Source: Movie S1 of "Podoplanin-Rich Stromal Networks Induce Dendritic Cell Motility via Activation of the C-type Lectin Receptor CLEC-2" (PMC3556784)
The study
The authors study how mouse dendritic cells (DCs, which carry antigens from tissues to lymph nodes) behave on their route to and within lymph nodes, and whether the receptor CLEC-2 on DCs and its ligand podoplanin on stromal cells play a part.

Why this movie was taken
It belongs to the opening, descriptive part of the study, before any comparison of genotypes. It is multiphoton intravital time-lapse imaging at the popliteal lymph node. DCs are labelled with the dye CFSE (green); red is second harmonic signal from collagen fibres. Stromal cells and lymphatic vessels have no label of their own in the stated channels. Single panel. The caption gives 30 s between frames, played at 8 frames/s; the printed clock runs from 0.00 to 22.00 min. The file has 160 frames, which does not fit a single 22 min run at 30 s, so rely on the printed clock. No scale bar is visible and the DC genotype is not stated.

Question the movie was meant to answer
How do labelled DCs behave over time at this site, and how do they relate to the collagen fibres?

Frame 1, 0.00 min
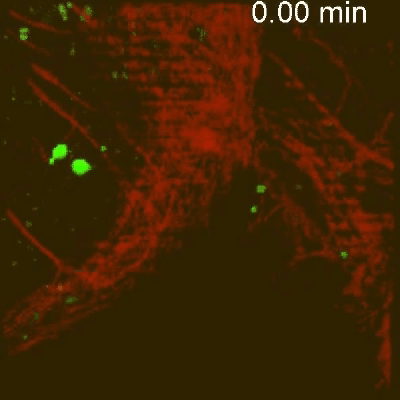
Dendritic cells (DCs) carry antigen from peripheral tissue through afferent lymphatics to the draining node, here the popliteal node behind the knee. From other work, CCR7 on DCs senses CCL21 from lymphatic endothelium and node stroma, and DCs crawl by actin-driven shape change, often squeezing through gaps in the matrix rather than digesting it. Lymphatic endothelium and fibroblastic reticular cells both display podoplanin, the ligand of CLEC-2 on DCs, so stromal contact could influence how DCs extend and move. This recording probes the behaviour itself: whether DCs move, change shape or stay put, and whether they follow collagen.

At the start, two strongly CFSE-labelled DCs sit close together in a collagen-poor pocket, between isolated straight fibres and a dense meshwork that is probably capsule or surrounding connective tissue. Both have compact bodies; one extends a short, knobbed process and the other tapers to a small point, so they may be starting to polarise, though one frame cannot show movement. Neither is clearly aligned along a thick fibre. The smaller, dimmer signals could be cell fragments, autofluorescent cells or DCs partly out of the focal volume. Collagen-free areas are not necessarily empty, since unlabelled stroma, lymphatic vessels or lymphocytes could fill them.

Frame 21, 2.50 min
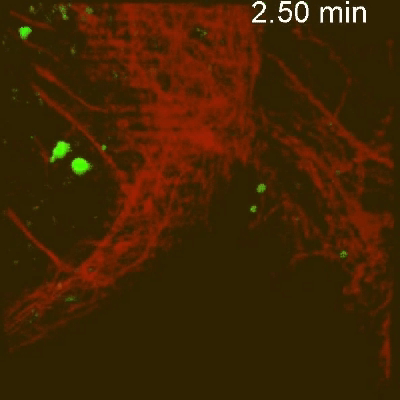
The two paired DCs are holding their positions rather than migrating. Over 2.5 min neither body moves by more than a small fraction of its width, and the gap between them persists. The cell with the knobbed process changes at both ends: its body swells by about a sixth of a cell width at the end opposite the process, while the process draws back slightly and its CFSE signal falls by about a quarter. Its neighbour keeps a compact body with a blunt tip. This probably reflects local actin-driven remodelling of the cortex, perhaps with cytoplasm shifting out of the process, without the sustained front-to-rear traction needed to travel. Weak guidance cues or confinement by unlabelled stroma could both explain this.

Near the thin fibres away from the pair, a broken CFSE signal becomes a bright, compact cell; it is already bright at 0.5 min, breaks up once more at 1 min and is compact from 1.5 min. It was probably a DC moving in and out of the focal volume as the tissue pulsed. The collagen signal around the pair also roughly doubles within minutes, too fast for new matrix, so a shift in imaging depth is the likelier cause.

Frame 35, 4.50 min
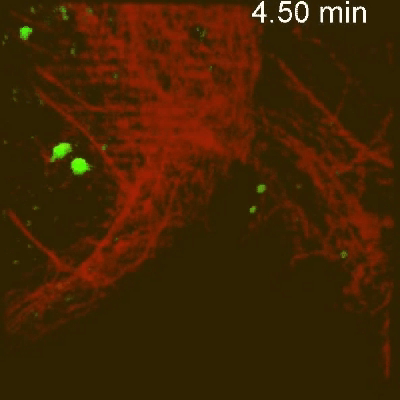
The paired DCs remain sessile, and the cell with the process is now slowly losing it. Over these 2 min the process stays on the same side, but its CFSE signal drops by about a third. The body lengthens briefly to 3.5 min, reaching out at the end opposite the process, and then returns to about its 2.5 min length, flatter in outline but no longer overall. Its neighbour stays rounded, with only a small point that varies little more than between successive frames. DCs crawling through tissue in other studies typically cover several micrometres per minute, so sustained migration should have shown as a displacement of roughly a cell body. The collagen landmarks stay nearly in register, so tissue drift is not masking such a move.

The compact cell near the thin fibres also stays put and bright, which fits the earlier view that it came into focus rather than crawled in. None of these cells starts to track along collagen. Probably the elongated cell's cortical actin is active but not coupled to productive traction; weak chemokine guidance, adhesion to unlabelled stroma or poor cell health could each explain this.

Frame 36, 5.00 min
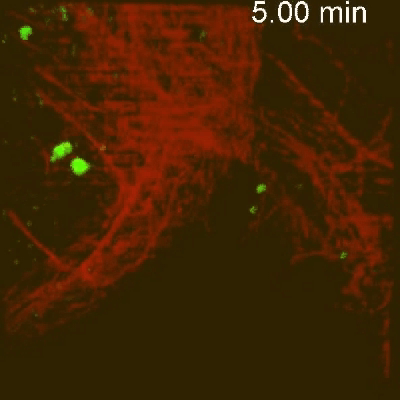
Over this interval, apparently a single 30 s step, the dendritic cells do not migrate: the paired cells keep their positions and separation, and the compact cell near the thin fibres also stays put. The elongated cell keeps its short process on the same side, and its neighbour's fine point looks blunter, with a slightly fuller flank. These differences are no larger than earlier frame-to-frame fluctuations, so they could be small cortical movements or sampling noise and do not show a new leading edge forming.

The interval is too short to tell a pause from lasting arrest, but it extends the non-migratory behaviour to about 5 min. It does not separate weak guidance, adhesion to unlabelled stroma or poor cell health. The fine collagen texture varies while the larger fibres hold their places, which argues against matrix remodelling by the cells.

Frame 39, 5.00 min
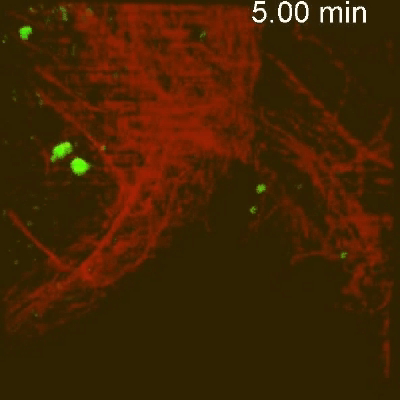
No biological time passes here that could be read as behaviour: the printed clock stays at 5.00 min, and the dendritic cells keep the same positions, gap and outlines, so this is most likely the same time point shown again. It adds nothing to the duration of their arrest, which still stands at about 5 min.

The repeat does show how much apparent change arises without the cells doing anything. The rounded cell's fine point, the faint CFSE specks and the fine collagen texture all vary slightly, probably from video encoding. Subtle edge changes, such as the blunter tip and fuller flank noted earlier, are therefore weak evidence for actin-driven cortical activity. The elongated cell's persistent short process remains a real asymmetry, but it does not show that the cell is actively protruding.

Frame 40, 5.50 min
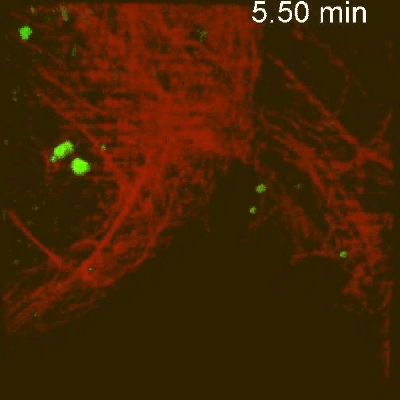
The dendritic cells remain arrested, now for about 5.5 min on the clock. The paired cells keep their positions and gap, the compact cell near the thin fibres stays put, and the main collagen fibres remain in register, so tissue drift is not hiding a move.

The elongated cell is about as long as it has yet been, and its process looks slightly narrower where it joins the body, so the knob is distinct again. The CFSE signal at the knob is still only about half what it was at the start. A process that thins in one place while the far end of the body reaches out slightly could reflect cytoplasm shifting along the cell through local actin and myosin activity, or the process leaving the imaged depth. Neither would pull the cell forward. The rounded neighbour swaps its fine point for a broader shoulder, but this is close to the variation seen in the repeated frame, so it is not evidence of a new leading edge. Neither cell turns toward or spreads along collagen, and the cause of the arrest remains open.

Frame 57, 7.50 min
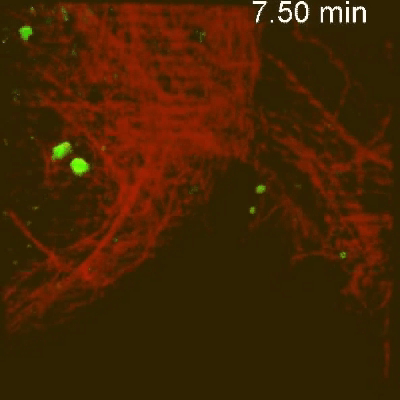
The elongated dendritic cell loses its distinct process while staying where it is. The knob is still separate at 6.5 min, then shrinks to a dim taper by 7.0 to 7.5 min: its tip draws back by about a tenth of a cell width and its CFSE signal halves. The opposite end also pulls in slightly by 7.5 min and the whole cell's signal falls by about a tenth, while the rounded neighbour does not shrink. This is more like a process being withdrawn, probably by cortical contraction, than a body broadening into it. The collagen signal around the pair keeps rising, so part of the loss could be the process leaving the imaged depth.

The cell does not follow through with migration: the pair keeps its gap, and the compact cell near the thin fibres also stays put, extending the arrest to about 7.5 min. At the lower edge of the dense mesh, a very faint CFSE signal is first detectable at 7.5 min where none was seen before; it could be a weakly labelled cell entering the imaged volume.

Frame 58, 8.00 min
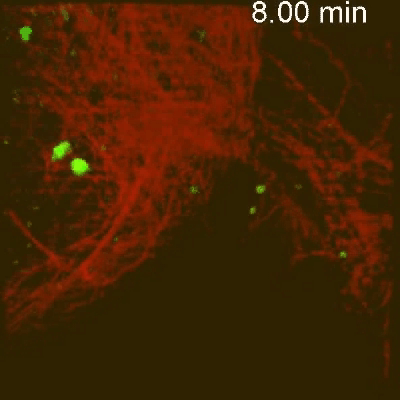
A weakly labelled CFSE-positive cell or fragment is coming into view at the lower edge of the dense collagen mesh. Its signal rises about tenfold in this 30 s step, from barely detectable to a compact speck about half as wide as a bright DC, at the same place. That is too quick for dye uptake, so it is probably moving up into the imaged depth, or the imaged depth is moving onto it.

The dendritic cells already in view stay arrested, now for about 8 min. Both members of the pair keep their positions and gap, and the other small CFSE-positive bodies hold their places. The elongated cell looks slightly slimmer in its bright core, with a faint shoulder where the former process meets the body, while its two ends barely move; one step of this size is close to frame-to-frame variation. The rounded neighbour shows its small point again on the same side, as it has on and off before, so no new leading edge is forming.

The collagen mesh changes texture while the thick bundles stay in register, which probably reflects sampling depth rather than remodelling, and neither paired cell engages a fibre.

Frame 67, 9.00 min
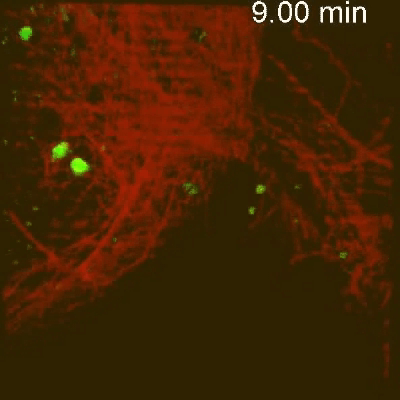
The paired dendritic cells remain arrested, now for about 9 min, with their gap unchanged and thick collagen bundles still in register. The elongated cell becomes shorter and blunter by about a tenth of its length, mostly in the step to 8.5 min, with both ends pulling in and its width unchanged. This continues the shortening that began as the process was lost, so the cell is rounding up rather than polarising, although the drifting imaged depth could also be cutting off its ends. The rounded neighbour keeps its size and shows no new leading edge.

The clearest change is in the dim CFSE-positive body at the lower edge of the dense collagen mesh. It widens stepwise from a compact speck at 8.0 min to a patchy signal roughly twice as broad by 9.0 min, mostly away from the nearby pair of small bodies, while its original side stays in place. This could be a weakly labelled DC spreading a process, or one entering the imaged volume at an angle. The second is at least as likely, because the collagen texture changes too. Spreading without displacement of the original side is not yet migration, and no cell visibly tracks along collagen.

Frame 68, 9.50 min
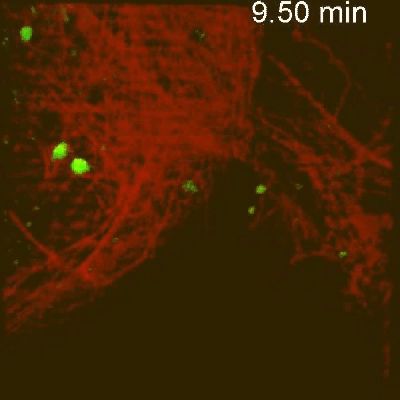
The paired dendritic cells stay arrested, now for about 9.5 min, keeping their positions and gap while the thick collagen bundles remain in register. The elongated cell looks smoother and slightly slimmer at nearly the same length, and its area falls a little further. This adds to its gradual shrinking in outline; cortical contraction could produce it, but so could loss of its margins from the imaged depth, and neither needs the cell to polarise. Its rounded neighbour keeps its small point on the same side without extending it.

The dim CFSE-positive body at the edge of the mesh gathers its patches into a more continuous, ragged signal over about the same area. Its centre shifts by roughly an eighth of a bright DC width toward the mesh, in line with the spreading of the previous minute and well above the wander of the small stationary bodies nearby. It could be a weakly labelled cell beginning to move or one still entering the imaged volume at an angle; one step cannot separate these. No cell visibly engages or follows a collagen fibre.

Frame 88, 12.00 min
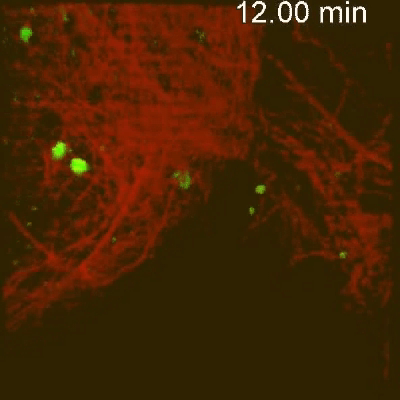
A dim CFSE-positive cell at the lower edge of the dense collagen mesh is now probably crawling, while the bright paired dendritic cells (DCs) stay arrested at about 12 min. From 9.5 to 11 min its ragged signal gathers into a rounder body and roughly doubles in total, so more of the cell is also entering the imaged volume. It then extends a lobe toward the mesh, away from the two small bodies, visible from 11.5 min. By 12 min its centre has shifted the same way by roughly half a bright DC width. The pair, the two small bodies and the thick collagen bundles stay in register, so sideways tissue drift cannot explain this.

Body rounding, then extension of a lobe, fits actin-driven amoeboid crawling, though the steadily drifting depth cutting through an obliquely placed cell could look similar. If this is a DC, the site permits some motility, so arrest of the pair is probably local or cell-specific. The advance runs beneath or into the mesh, with no clear alignment to one fibre. The elongated member of the pair shortens slightly further in place.

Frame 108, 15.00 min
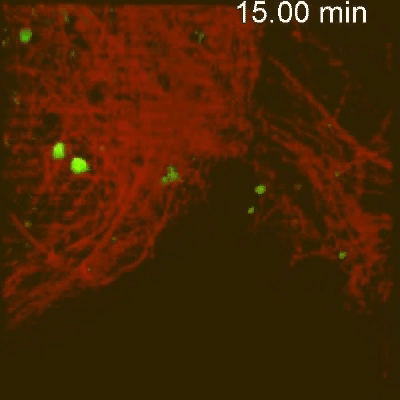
The dim CFSE-positive cell beside the dense collagen mesh is crawling toward the side where the paired DCs lie, in an extend-then-follow cycle. Its front lobe enlarges by 12.5 min and lies beside the rear body at 13 min; the two then merge, and the trailing side is drawn in by about 14 min. This order strengthens the case for crawling over a cell drifting into focus, with actin-driven protrusion probably followed by actomyosin contraction of the rear. The waist between the lobes may mark a squeeze through a matrix gap.

The cell's centre moves about three quarters of a bright DC width in 3 min, mostly before 14 min. It then slows and spreads into several short lobes by 15 min, perhaps probing alternative paths. Its route skirts the mesh without following any one fibre.

The pair stays arrested at about 15 min. The elongated member becomes slimmer and dimmer than at any earlier time, losing about a seventh of its outline and signal in these 3 min while its neighbour hardly changes. It is probably rounding up or partly leaving the imaged depth, not moving on, so motility still differs from cell to cell at this site.

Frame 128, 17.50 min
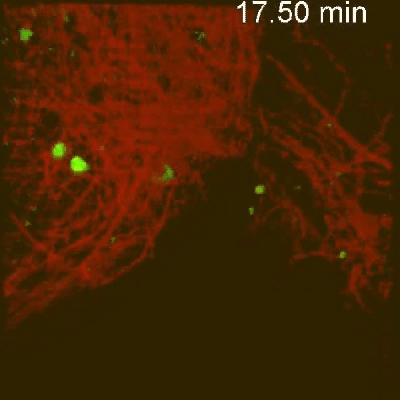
The crawling cell beside the dense collagen mesh slows while one extension keeps creeping toward the paired DCs. By 16.5 min its several short lobes have regrouped into a crescent with a faint extension on that side. By 17.5 min the brighter mass behind is a compact wedge that has moved by only a small fraction of a body width, while the extension is a broad, dim fringe whose front has advanced by about a third of a bright DC width since 15 min. The fringe overlaps denser collagen than the wedge does. The cell is probably pushing a thin or deeper-lying front beneath or into the mesh while its bulk waits, perhaps held at a tight matrix gap. Its motility looks intermittent, although a front partly outside the imaged depth cannot be followed precisely.

The paired DCs remain arrested at about 17.5 min. The elongated member looks rounder than at 15 min without moving its centre, mostly by becoming a little shorter and broader, and stays clearly smaller than at the start. Its neighbour keeps the same small point. Neither cell aligns with a fibre, and the cause of the arrest remains open.

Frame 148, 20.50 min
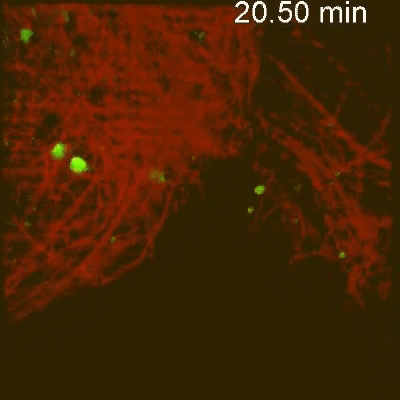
The crawling cell beside the dense collagen mesh resumes its advance toward the paired DCs, with the dim fringe as its leading side. By 18.5 min the CFSE signal spreads into it and the bright wedge behind flattens. By 19 min the body's centre has moved on by more than a third of a bright DC width, and then it slows again, reaching about half a width by 20.5 min. This looks like cell contents flowing into a protrusion, with the rear drawn up by actomyosin contraction, in a stop-and-go rhythm.

The cell also loses almost half of its signal, leaving a brighter spot mainly at the trailing side. A small CFSE-positive body of similar brightness nearby does not fade, so general dye bleaching is unlikely. The front is probably sliding deeper beneath or into the mesh and partly leaving the imaged depth, though thinning by spreading could contribute. It follows no single fibre.

The paired DCs remain arrested at about 20.5 min, the elongated member dimming slightly further, even as this cell moves nearby.

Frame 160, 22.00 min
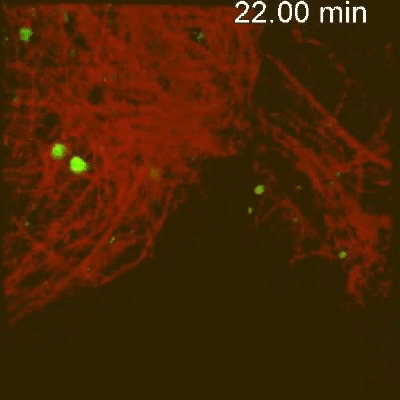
The crawling cell beside the dense collagen mesh is probably now slipping out of the imaged depth, rear last. Its trailing bright spot dims by 21 min and is gone by 22 min, leaving a faint, smaller patch about a quarter of a bright DC width closer to the paired DCs, with little more than a third of the 20.5 min signal. The small CFSE-positive body nearby, of similar brightness, does not fade to match, so general dye bleaching cannot explain this. Losing the rear after the front supports my earlier view that the cell is sliding beneath or into the mesh. The imaged depth is itself drifting, and flattening or death with loss of dye remains possible. Part of the small sideways advance comes from losing the rear, so any continuing movement is mostly in depth.

The paired DCs end the recording arrested for about 22 min. The elongated member is now nearly round, a third shorter than at the start and with roughly 40% less detected signal, whereas its neighbour keeps its size and small point. Fine fibres surround both without either cell visibly tracking along one. Collagen alone therefore does not predict who moves; cell state or unlabelled stromal contacts may, but this movie cannot test CLEC-2 or podoplanin.

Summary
Dendritic cells (DCs) carry antigen to lymph nodes. From other work, CCR7 senses CCL21 while actin protrusion and actomyosin contraction move the cell through matrix gaps. Here, most CFSE-labelled cells do not travel. Two bright, neighbouring DCs keep their positions and gap from 0 to 22 min. One has a knobbed process at the start; its body reaches out at the opposite end until about 6 min while the process fades, the process is lost by about 7.5 min, and the cell then shortens steadily and ends nearly round, a third shorter than at the start. The other changes little. A compact cell near the thin fibres brightens within about 1.5 min, probably by coming into focus, and stays put. A dimmer cell, probably a DC, is first faintly detectable at the edge of the dense collagen mesh at 7.5 min. It advances in extend-then-follow steps from about 9.5 to 14 min, spreads into lobes by 15 min, slows while one extension creeps on, advances again by 19 min, and is nearly lost by 22 min. Collagen signal rises about tenfold around the pair and fades at the mesh's lower margin throughout, too fast for new matrix, which suggests a steady drift in sampling depth.

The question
The movie answers this partly. At this site most labelled cells are sessile, at least for 22 min: the pair, the compact cell and several small bodies hold position throughout. One dim cell probably crawls intermittently, covering about two and a half bright-DC widths between 8 and 22 min while small bodies nearby stay still. Depth drift through an obliquely placed cell could add to this apparent path, but its sequence of lobe, waist and drawn-in rear favours crawling. In other work on the popliteal node, DCs delivered by lymph likewise include both migrating cells and cells that stay sessile in the subcapsular sinus for 2 h (PMC6120996); whether these cells lie in that sinus is not shown. No cell visibly aligns with or tracks along a fibre. The crawling cell moves along or beneath the mesh, while the pair seems almost free of it at 0 min but surrounded by 22 min without responding. Overlap does not prove contact, because depth is unresolved. The movie cannot show why cells stop, or test CLEC-2 or podoplanin.

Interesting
1. Motile and arrested cells share one site. Arrest may depend on cell state, viability or local stromal contact rather than on a tissue-wide block. I am fairly sure of the difference, less so that the dim cell is a DC. A viability dye, a DC-specific marker and labelled podoplanin-positive stroma would test this.

2. One arrested DC first extends, then loses its process and rounds up without moving, and its detected signal falls by roughly 40%, while its neighbour keeps its size. It may be losing polarity, or slowly leaving the imaged depth. I am sure of the one-way shortening after about 6 min but unsure of its cause, since depth drift could produce much of it. Full z-stacks with an F-actin reporter, then added CCL21, would show whether it truly rounds and whether it can polarise and travel.

3. Rounded collagen-free gaps persist in the dense mesh from about 8 to 22 min, one already by 5 min. They could hold unlabelled cells or vessels, or be passages through the capsule. I am fairly sure that they persist but unsure what they contain. LYVE-1, CD31 and podoplanin labelling with z-stacks would identify them, and longer recordings would show whether DCs use them.

